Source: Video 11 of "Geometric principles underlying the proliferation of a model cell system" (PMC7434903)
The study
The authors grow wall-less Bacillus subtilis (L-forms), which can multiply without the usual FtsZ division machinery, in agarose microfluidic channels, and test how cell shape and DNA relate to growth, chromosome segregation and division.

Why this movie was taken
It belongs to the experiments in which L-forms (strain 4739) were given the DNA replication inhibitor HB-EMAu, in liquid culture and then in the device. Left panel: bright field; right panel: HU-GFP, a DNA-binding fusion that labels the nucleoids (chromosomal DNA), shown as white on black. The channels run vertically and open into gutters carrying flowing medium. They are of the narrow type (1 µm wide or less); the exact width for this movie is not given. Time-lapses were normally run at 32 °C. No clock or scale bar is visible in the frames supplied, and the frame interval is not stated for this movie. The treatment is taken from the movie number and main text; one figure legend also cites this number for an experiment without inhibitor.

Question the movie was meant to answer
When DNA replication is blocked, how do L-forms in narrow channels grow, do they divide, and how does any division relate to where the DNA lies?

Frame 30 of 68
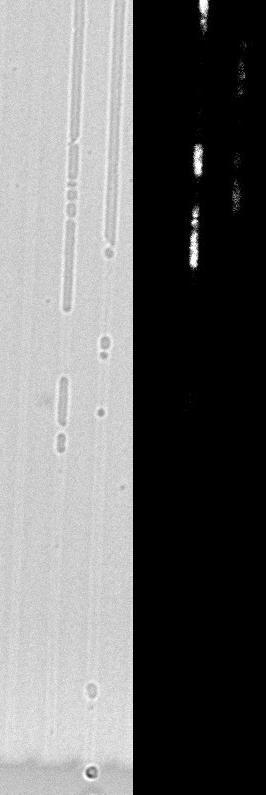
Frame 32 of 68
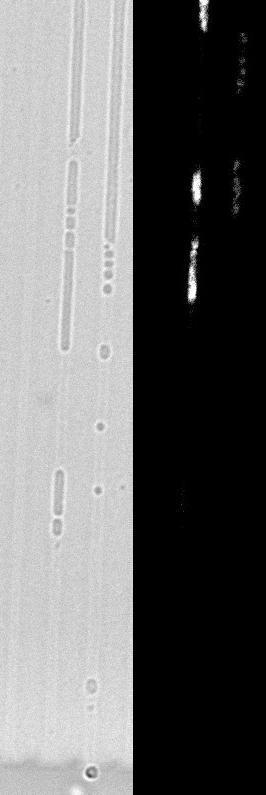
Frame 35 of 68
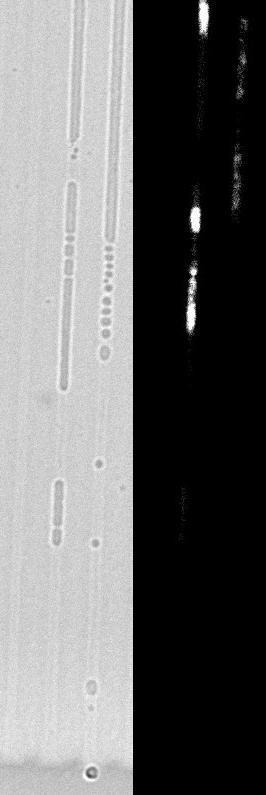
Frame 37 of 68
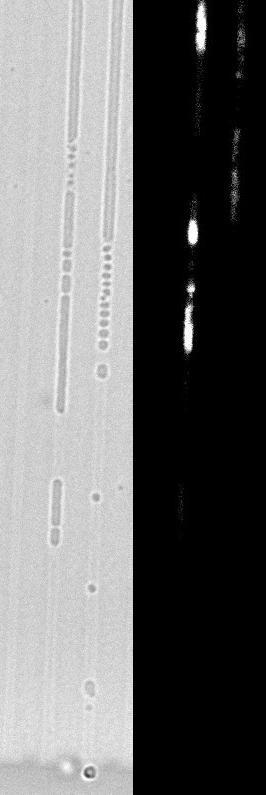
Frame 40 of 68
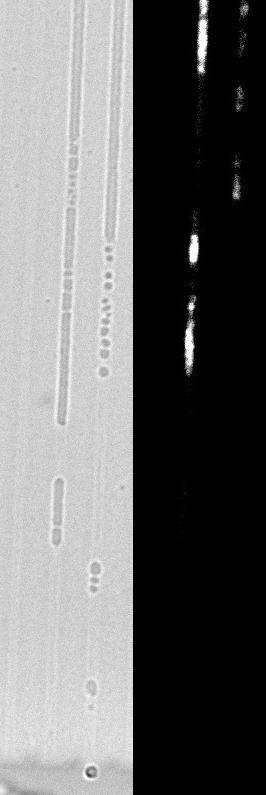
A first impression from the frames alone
The last nucleoid stretches toward the tip while the cell sheds vesicles and snaps back when shedding stops. Seen: the last nucleoid is compact at frame 27. It becomes a longer, dimmer stretch through frames 29–37, the period when most DNA-free vesicles appear. Its tip-side edge is closest to the tip at about frame 37. By frame 39 the edge has jumped back and the stretch has broken into separate masses, and net shedding stops in the same interval. The nucleoid then retreats further until about frames 54–56, with almost no new beads. My notes treated the nucleoid changes and the shedding separately. Inference: cytoplasm leaving through a nozzle-like tip drags or stretches the chromosome, which recoils elastically when outflow stops, so the nucleoid would act as an internal flow gauge. Alternatively, an advancing or compacting nucleoid may itself control whether material leaves. A single DNA-free bud at frames 22–25 came without obvious stretching, so weak outflow may not be enough.

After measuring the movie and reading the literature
DNA drift pauses once while bacterium sheds beads
In one wall-less bacterium, DNA that had been drifting away from a stuck cell tip paused once for about half an hour while the tip shed DNA-free beads, but similar pauses occurred without shedding, and nothing shows that outflow stretched the DNA like a spring.

Cause and generality are untested: one episode, one cell, no cytoplasmic tracer, and the far cell end out of view. The one measured comparison cell (Movie 12) goes against the idea.

The right-hand L-form is pinned at its gutter-facing tip (y=237-242 px in all 68 frames) and at first grows upward, 140 to 237 px in ten 3-minute intervals. The last DNA edge recedes from 239 to 205 px by frame 27. Over frames 28-37, while vesicle area outside the tip rises about twelvefold, recession stops and partly reverses (+0.64+-0.36 px/frame, against -1.12 before and -1.19 after). At frame 38 the edge falls back and net shedding ends. That timing is real; neither drift nor splicing explains it.

Its meaning changes on measurement. At half-maximum the edge merely halts (slope -0.04) and the "snap" is 3 px, not 16. The tip mass itself shifts at frames 36-37, before vesicle area peaks, and not at 37-38. The nucleoid lengthens mainly because its upper edge moves about 37 px away from the tip, and it splits before the drop. Dimming cannot be trusted because contrast appears rescaled. The next nucleoid up halts too: a pause of the whole column, not local pulling.

The simplest account is that growth volume leaves as beads, so DNA is no longer carried upward. Estimated bead volume (5-10 px of cell length per frame) is of the order of expected growth (about 7), but bead size was judged by eye and growth may have slowed. The single bud at frame 22 coincides with a 3-4 px tipward shift.

Evidence against is substantial. The column is no faster at frames 38-60, without clear new beads, than during shedding; tipward steps of 2-3 px and an early near-halt occur without buds. The edge advances tipward again late in the movie with no new beads. In Movie 12, beads form while DNA recedes. Frame-rate correlation is weak and, if anything, DNA leads. Coincidence with slowing growth or an off-field event remains nearly as likely (about 37% against 45%).

The paper reports the pearling and, separately, abrupt nucleoid reversal after a cell end is cut off (Fig. 6, Supplementary Fig. 5). It does not describe this pause. Seven searches found nothing closer; Listeria L-forms show elastic strands, but outside the cell. I rate it a modest, unreplicated variant of known nucleoid repositioning, with the elastic flow-gauge reading unsupported.

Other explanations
1. Elastic stretching by outflow with snap-back (about 8%). For: edge reversal and fall-back bracket the shedding. Against: the second nucleoid halts too; most lengthening is away from the tip; splitting precedes the drop; the mass moves before the drop and not during it; the half-maximum edge drops only 3 px; a tipward advance as large occurs from f55-58 on (10-frame slopes up to +0.88 to +1.03 px/frame at 30-50%) with no new beads at the tip, though DNA is then dimmer and more diffuse.
2. DNA position or compaction controls shedding (about 10%). For: the paper finds division only away from nucleoids; DNA is about 36 px from the tip when heavy beading starts; the edge slightly leads. Against: shedding stops just as DNA recedes further, the opposite of simple occlusion.
3. Coincidence: slowing growth, or an off-field event at the far end, with ordinary nucleoid re-spacing (about 37%). For: one episode in one cell, equal halts without shedding, weak correlation. Against: heavy beading and the halt start within a frame or two of each other, and the f22 bud coincides with a shift.
4. Drift, focus or display scaling: drift excluded; scaling likely accounts for the apparent dimming and the threshold-dependent part of the snap.

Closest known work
Nearest: PMC7434903 (source paper, opened): same strain, drug and channels; pearling, and abrupt nucleoid reversal after loss of an anucleate end. Differs: single-nucleoid cells and one large division. Left as new: only a one-cell coincidence between a pause of a multi-nucleoid column and serial bead shedding.
PMC5123018 (passages read): Listeria L-forms pearl; strands to vesicles stretch under imposed flow and retract. Differs: membrane strands, not nucleoids inside the parent cell.
PMC11952301 (passages read): E. coli nucleoids positioned and compacted by polysomes in DNA-free regions. Differs: walled cells, no shedding.
PMC6200837 (search listing only, a check, not opened): loci and particles in compressed E. coli.
Wu et al. on E. coli confinement: known to me here only through the source paper's text; my search did not return it.

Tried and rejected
Stage drift: tip and mouth particle fixed. Wall speck as marker: match score falls to 0.2-0.4, not used. Spliced or repeated frames: no frame-to-frame difference near zero. Nucleoid intensity as stretch measure: rejected for apparent per-frame rescaling and saturated pixels. Raw frame-to-frame correlation: not significant. Automatic bead counts: up to 19 against about 12 in the row by eye (some of the excess are real beads farther down), and beads are lost after about f46, so late area is not a shedding measure. Left cell as control: it divides itself, not independent. Movie 12 as repeat: DNA edge falls 382 to 359 px (f26-29) and 369 to 336 (f35-40) around whole-end divisions, but recedes 339 to 314 (f44-55) while beads form. Bead shedding in Movies 9 and 10 was not tracked.

